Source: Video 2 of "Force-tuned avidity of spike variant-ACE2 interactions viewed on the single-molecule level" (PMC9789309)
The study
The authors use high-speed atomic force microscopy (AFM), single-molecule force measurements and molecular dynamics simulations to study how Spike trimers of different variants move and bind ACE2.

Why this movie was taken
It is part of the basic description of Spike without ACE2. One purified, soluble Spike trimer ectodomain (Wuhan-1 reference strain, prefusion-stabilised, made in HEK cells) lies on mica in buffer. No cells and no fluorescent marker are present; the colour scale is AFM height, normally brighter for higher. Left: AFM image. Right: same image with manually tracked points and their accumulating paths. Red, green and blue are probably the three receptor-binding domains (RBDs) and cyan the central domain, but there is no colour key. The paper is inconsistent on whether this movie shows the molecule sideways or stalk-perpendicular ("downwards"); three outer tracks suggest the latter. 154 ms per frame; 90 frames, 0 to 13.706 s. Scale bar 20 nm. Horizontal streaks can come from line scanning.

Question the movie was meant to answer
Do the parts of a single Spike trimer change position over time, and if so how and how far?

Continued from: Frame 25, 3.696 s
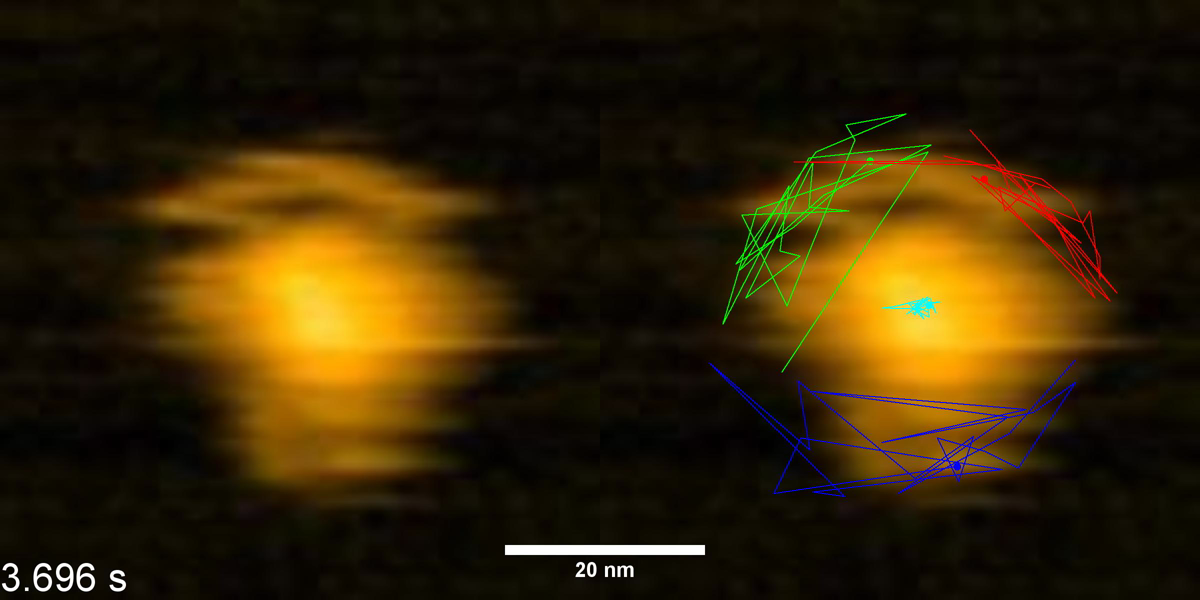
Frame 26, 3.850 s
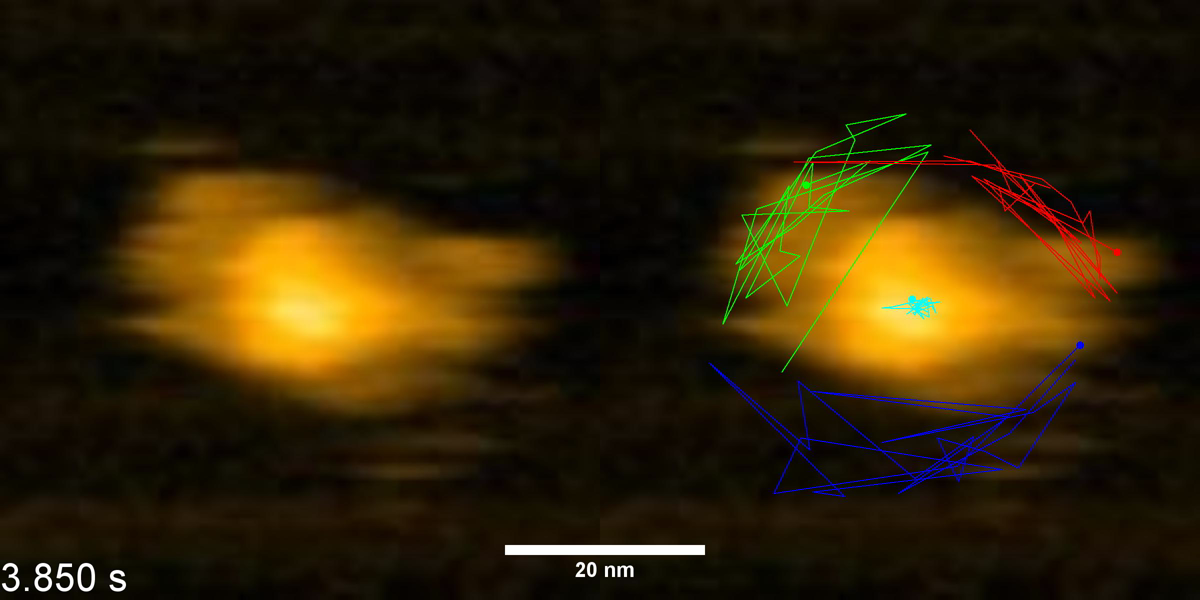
The trimer breaks up last frame's pairing of two S1 lobes and brings a different pair together, so no particular pairing holds, as expected of separately tethered domains. The two lobes on the thin arc part in opposite directions, one about 50° clockwise while reaching from 14 to 21 nm, the other about 25° counterclockwise at an unchanged 16 nm. The arc is replaced by a distinct arm and by a broad lobe continuous with the core, so the separation is real.

The third lobe's broad stub has vanished, and its marker swings about 65° counterclockwise to within 10 nm of the extended arm. Only a shoulder of the core lies there, with no separate head, while faint streaks remain between the lobe's old and new bearings. The domain was perhaps caught in mid-swing, or folded against the core, so that 17 nm step is uncertain. The core shifts only about 1 nm and stays tallest.

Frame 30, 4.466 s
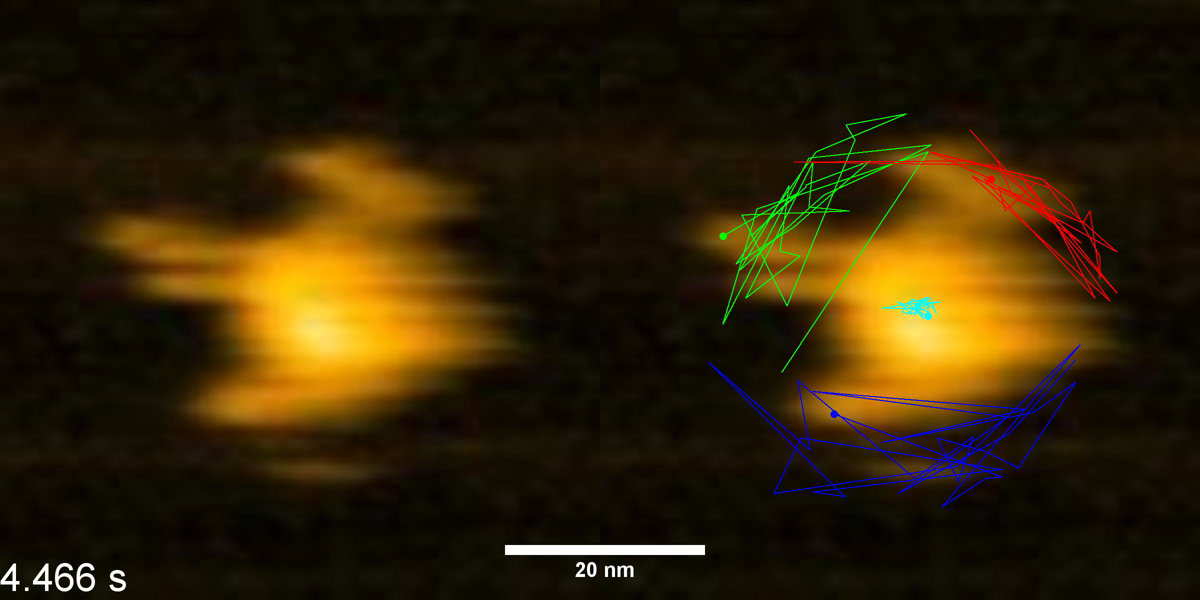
The trimer's S1 domains pass through a settled phase and then a fast rearrangement, so their thermal motion is uneven in pace. The lobe that vanished at 3.850 s reappears by 4.004 s as a distinct patch 18–20 nm out, at its earlier bearing, so the close pairing I reported then was probably brief folding or a tracking error. For three frames it stays separate, creeping only about 20° counterclockwise.

At 4.158 s all three lobes stand 18–19 nm out with near-threefold spacing. By 4.312 s the other two draw in to 15 nm and merge beside the core, then part.

At 4.466 s the persistent patch is replaced by a stub on the core, 74° clockwise and 14 nm out; that 18 nm step could involve a different S1 domain. Another lobe reaches 22 nm as split streaks, probably moving during scanning. The core shifts about 3 nm away from it, as in an earlier extension, suggesting the trimer tilts or slides, though tip drag remains possible.

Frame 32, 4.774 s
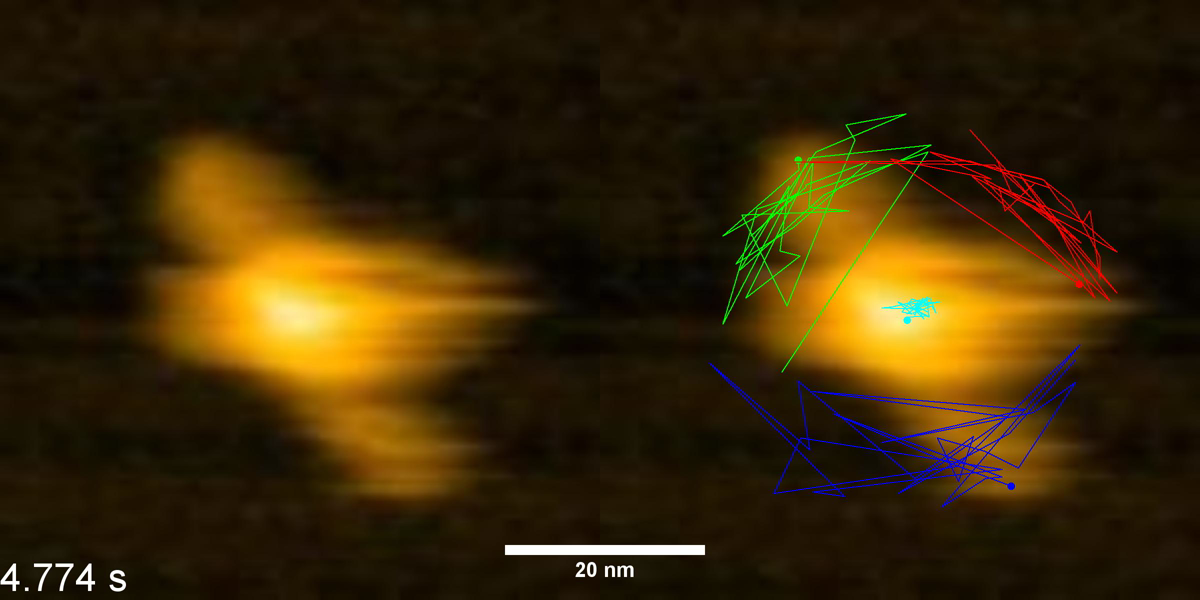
The trimer's S1 domains pair up and part again while its core recovers position, as expected of separately tethered parts fluctuating thermally. At 4.620 s, two lobes swing about 30° toward each other and share a broad, low patch, their markers only 9–10 nm apart. By 4.774 s that patch has narrowed to one head, which stays 18–19 nm out on a nearly unchanged bearing.

Its partner's marker jumps 22 nm, about 84° clockwise, onto a streaked projection. A shoulder already stood there in both preceding frames, so relabelling is likely, although the patch's narrowing shows that some S1 mass moved or folded in.

The third lobe reverses its last swing, turning about 56° and then 20° counterclockwise as it extends from 13–14 to 19–20 nm. Faint streaks near its new bearing at 4.466 s suggest the earlier stub was mid-swing or another S1 domain.

The core marker moves back about 2 nm as the streaked arm retracts, then settles. Its briefly split peak becomes single again, giving no sign of lasting S2 change.

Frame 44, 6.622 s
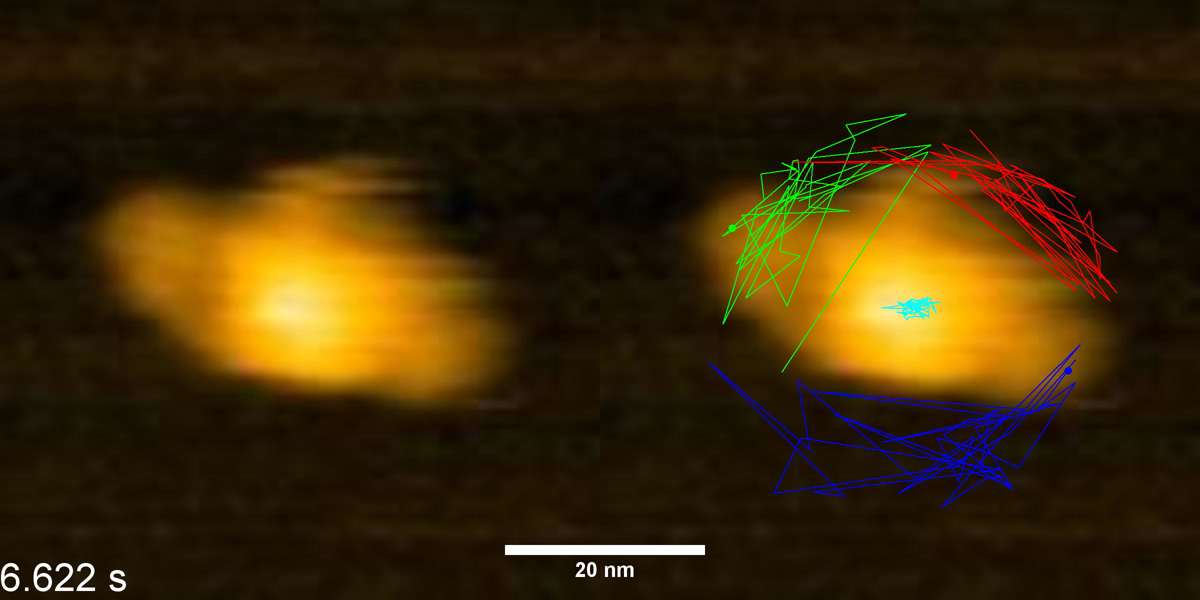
The trimer now flexes by letting two S1 lobes reach and fold in place while the third keeps swinging, then ends with a late turn. One lobe, on a narrow neck when it extends, keeps within about 15° of its bearing for 1.5 s, its reach changing between about 14 and 20 nm. The lobe across the core pumps in and out, from 20 nm to 12–14, out to 21 at 5.852 s and back to 14, with little net turn until 6.006 s. Such reversals fit thermal motion on a tether.

The third lobe's marker repeatedly swings 40–80° within one frame. It marks a separate head at 5.082 s, while streaks still project from the core's flank. Two S1 parts therefore seem to occupy that side, perhaps an RBD and an N-terminal domain, making it likelier that this track swaps between them.

From 6.006 to 6.622 s all three tracks turn counterclockwise, the first two by about 25° and 40° and the third by about 65°, leaving the first two almost opposite each other. Partial pivoting or tilting may contribute, but the unequal turns require internal flexing. The core marker barely moves, giving no sign of S2 refolding.

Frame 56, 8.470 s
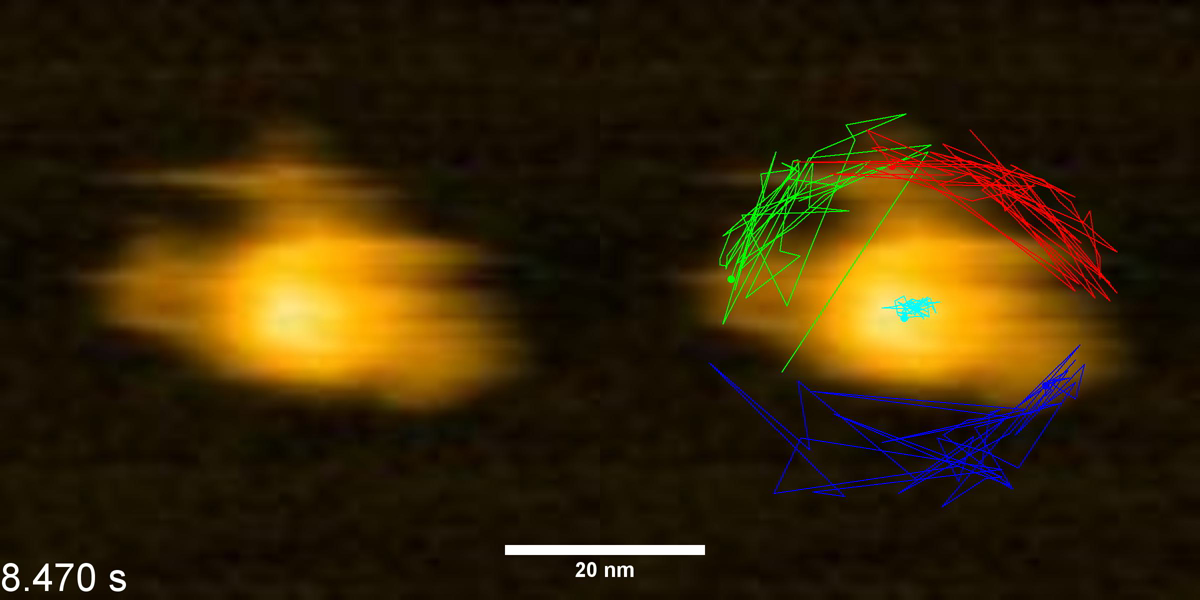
The trimer's three S1 lobes now behave very differently, as expected of separately tethered domains in unlike surroundings. One swings repeatedly over an arc of about 85°, 13–19 nm from the core. It forms a distinct head at the clockwise end of the arc at 6.930, 7.546 and 8.162 s, but each visit lasts a single frame, so it shows no sign of resting there. Two S1 parts alternating remain possible.

One partner holds its bearing within about 5° as a broad head 18–20 nm out from 6.776 to 7.546 s. It then swings back and forth over about 50°. At 7.700 and 8.316 s its old place is empty and a patch stands at the other end of its arc, so that swing looks real.

The other partner swings clockwise to a streaked patch beyond a gap at 7.238 s and returns. From 7.546 s it stays within about 10°, 16–20 nm out, as a stub on the core in every frame. A weak contact with mica, or with a neighbouring domain, probably holds it. The late turn ending at 6.622 s was therefore no sustained pivot.

The core marker moves under 2 nm per frame, and the core remains a single tallest peak, with no sign of S2 refolding.

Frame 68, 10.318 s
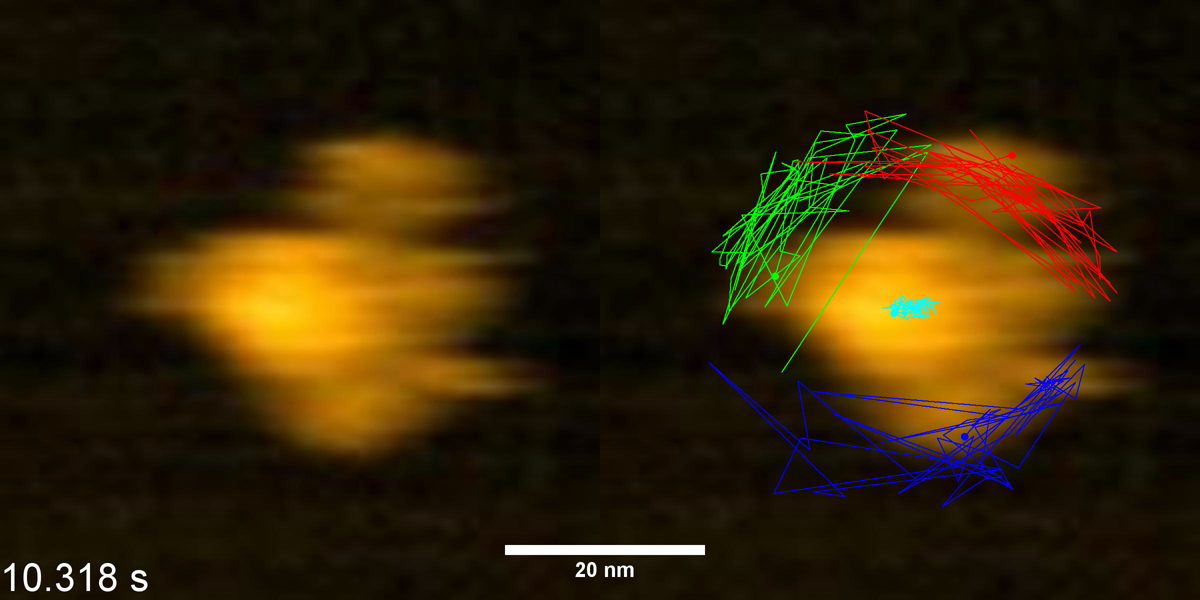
The trimer shifts which S1 lobes are mobile, as expected of thermal motion without a fixed programme. The settled lobe stays in place, 15–19 nm out, until 9.856 s, having rested for about 2.3 s, longer than either neighbour. It then turns about 35° clockwise within one frame, draws in to 14 nm and stays near its new bearing as a rounded lobe. A weak contact with mica may have let go.

Meanwhile the two neighbours keep swinging. One reaches about 20 nm at 9.240 s, then lies about 75° clockwise at 9.394 s as a streaked arm 23 nm out; its marker stays near that end of its arc until 10.010 s. The other has turned about 70° clockwise by 9.702 s, then jumps 20–22 nm across its arc and back in the next two frames. Both did this while the settled lobe held still, so rigid pivoting cannot explain the motion, though such leaps may be label swaps.

By 10.318 s one patch stands almost 20 nm out beyond a gap, and the second swinging lobe's marker has returned about 70° counterclockwise to a mere shoulder. Streaks persist on the core's other flank, so perhaps the second domain formed the patch and labels swapped.

The core marker barely moves, but the peak sits about 2 nm aside and looks lower, probably from stalk tilt or height error.

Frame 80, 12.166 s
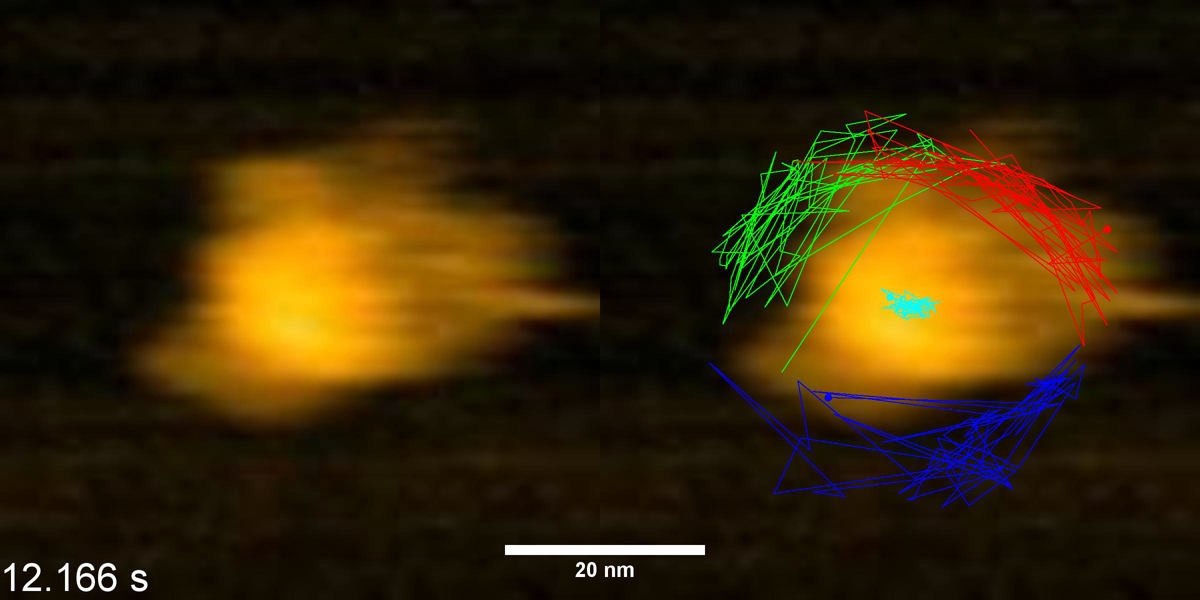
The trimer shows more than three outer parts at once in this interval. At 11.550 s, two lobes fork from one side of the core while a third projects from its flank and a fourth appears as streaks opposite. N-terminal domains may be moving separately from RBDs, but a moving domain could also be scanned twice within one 154 ms frame. Only three parts are tracked, so track swapping is a real concern.

The patch at 10.318 s illustrates this. At 10.626 s its marker jumps about 65° clockwise onto the flank while its neighbour's marker moves onto the patch's bearing, and a similar patch persists there at 10.934 s. That supports my suspected label swap.

At 10.626 s the trimer is also briefly compact and lopsided; its peak and core marker shift about 2–3 nm, then return by 10.934 s. Tilting of the stalk or sliding could explain this, without lasting S2 change.

The lobe opposite the fork reaches 22 nm at 11.088 s, folds to 14 nm at 11.396 s and extends again to 19 nm by 11.550 s. It then swings about 55° counterclockwise against the core by 12.012 s. At 12.166 s its marker lies about 85° clockwise on a low shelf 12 nm out, a 22 nm step so large that another S1 part may have taken the label.

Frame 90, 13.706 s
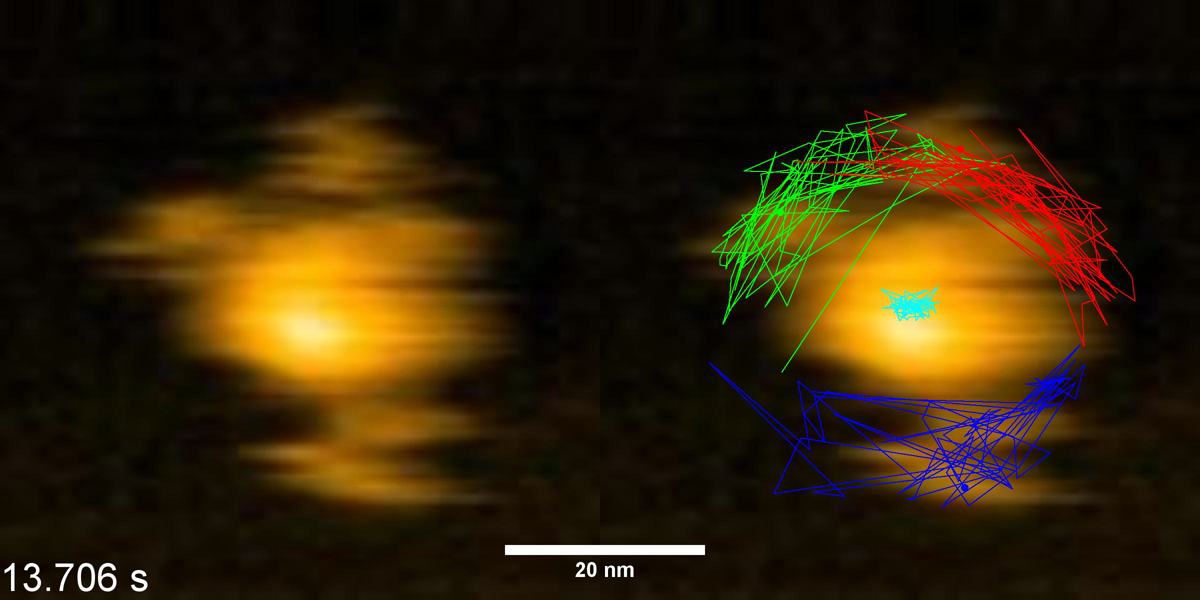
The trimer ends as it began, with three S1 lobes fluctuating around a steadier core, so these 13.7 s show bounded tethered motion and no lasting conformational change. The stub that replaced the opposite lobe at 12.166 s persists until 12.628 s, so an S1 domain did rest there. By 12.936 s it is gone and a distinct head stands about 80° counterclockwise; this reaches 20 nm out at 13.090–13.244 s, folds to 10–12 nm for two frames, then separates again at 19 nm.

Another lobe holds a rounded head about 23 nm out at 12.474–12.628 s before dissolving into streaks. Four outer parts appear at 12.474 s; N-terminal domains may join the RBDs, or one moving domain may have been scanned twice, and tracks may swap.

The core marker shifts about 3 nm at 13.398 s, then swings back by 4 nm; its whole record spans only about 6 nm, against broad arcs 9–23 nm out for the lobes. Across the movie the three lobes turn in the same direction in about a quarter of frames, no more than chance, so shared pivoting is at most a small part. Spike's outer domains therefore move without ACE2, probably thermally, though tip forces and RBD up/down states remain unresolved.

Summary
The Spike trimer carries receptor-binding S1 domains around an S2 fusion core. In this movie, the outer lobes fluctuate around a taller, steadier centre without ACE2; the centre is probably the stalk end of S2 pointing up, with the RBDs against the mica, the orientation tracked in later work with this assay (PMC13528683). The trimer starts with three lobes spaced about a third of a turn apart (0 s), opens into a Y (0.308 s), and compacts and reopens within one frame (1.694–1.848 s). Lobes often turn in opposite directions or change reach separately (3.542–3.850 s), and all three turn the same way no more often than chance predicts, so rigid pivoting is at most a small part. Activity passes between lobes: two mainly change reach around 4.8–6.0 s, another swings repeatedly from 6.9 to 8.5 s, and one settles beside the core from 7.5 to 9.9 s before turning away. An arm extends at 9.394 s. More than three outer parts appear at 11.550 and 12.474 s. At 13.706 s, lobes again surround a single tall core. This reversible wandering fits thermal motion of tethered domains, but tip forces and mica may shape it. No lasting S2 change is visible.

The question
Partly answered. The trimer's parts clearly change position: outer shapes extend, retract and swing between frames, as at 1.694–1.848 s, 3.542–3.850 s and 12.628–13.244 s. Markers lie roughly 9–23 nm from the core, about 17 nm on average, and nearly a third of frame-to-frame steps exceed 10 nm. The core marker stays within about 6 nm overall, moving about 1.4 nm in a typical frame and at most 4 nm. By 13.706 s, the outer tracks form broad arcs around a small central cluster. Exact distances are uncertain because markers often sit at a lobe's outer edge, lobes blur during scanning and labels may swap. The movie cannot identify RBDs, distinguish "up" from "down", or separate thermal motion from tip effects. Single-molecule FRET on Wuhan-1 Spike found RBD switching at about 2.6 (up) and 3.8 (down) per second (PMC8963877), so such switching could occur here between frames, but the large sideways swings do not report it.

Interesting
1. The lobes reach surprisingly far, often 18–22 nm from the core. Later work with this assay likewise found RBD tips about 20 nm from the centre on average, against 4.8 nm for RBD-up cryo-EM structures, and suggested that contact with a surface lets RBDs extend (PMC13528683). S1 may be loosening or spreading on mica, or the trimer may be in an opened prefusion form, which simple RBD hinging does not capture; tip broadening also contributes. Confidence: moderate. Test: lock or crosslink S1, and vary surface and tip force.

2. Four outer parts appear at 11.550 and 12.474 s, so N-terminal domains may move separately from RBDs. A single domain moving during the 154 ms scan could also be imaged twice. Confidence: low. Test: label each domain with a distinct Fab fragment, delete the N-terminal domain, or scan faster.

3. One lobe stays within about 10° from 7.546 to 9.856 s, while its neighbours swing by 50° or more, and then turns about 35° in one frame. Mica or a neighbouring domain may hold it and then let go, so the surface may set some resting times. Confidence: moderate for the pause, low for its cause. Test: dwell times at different salt concentrations, on other surfaces and with other scan directions.

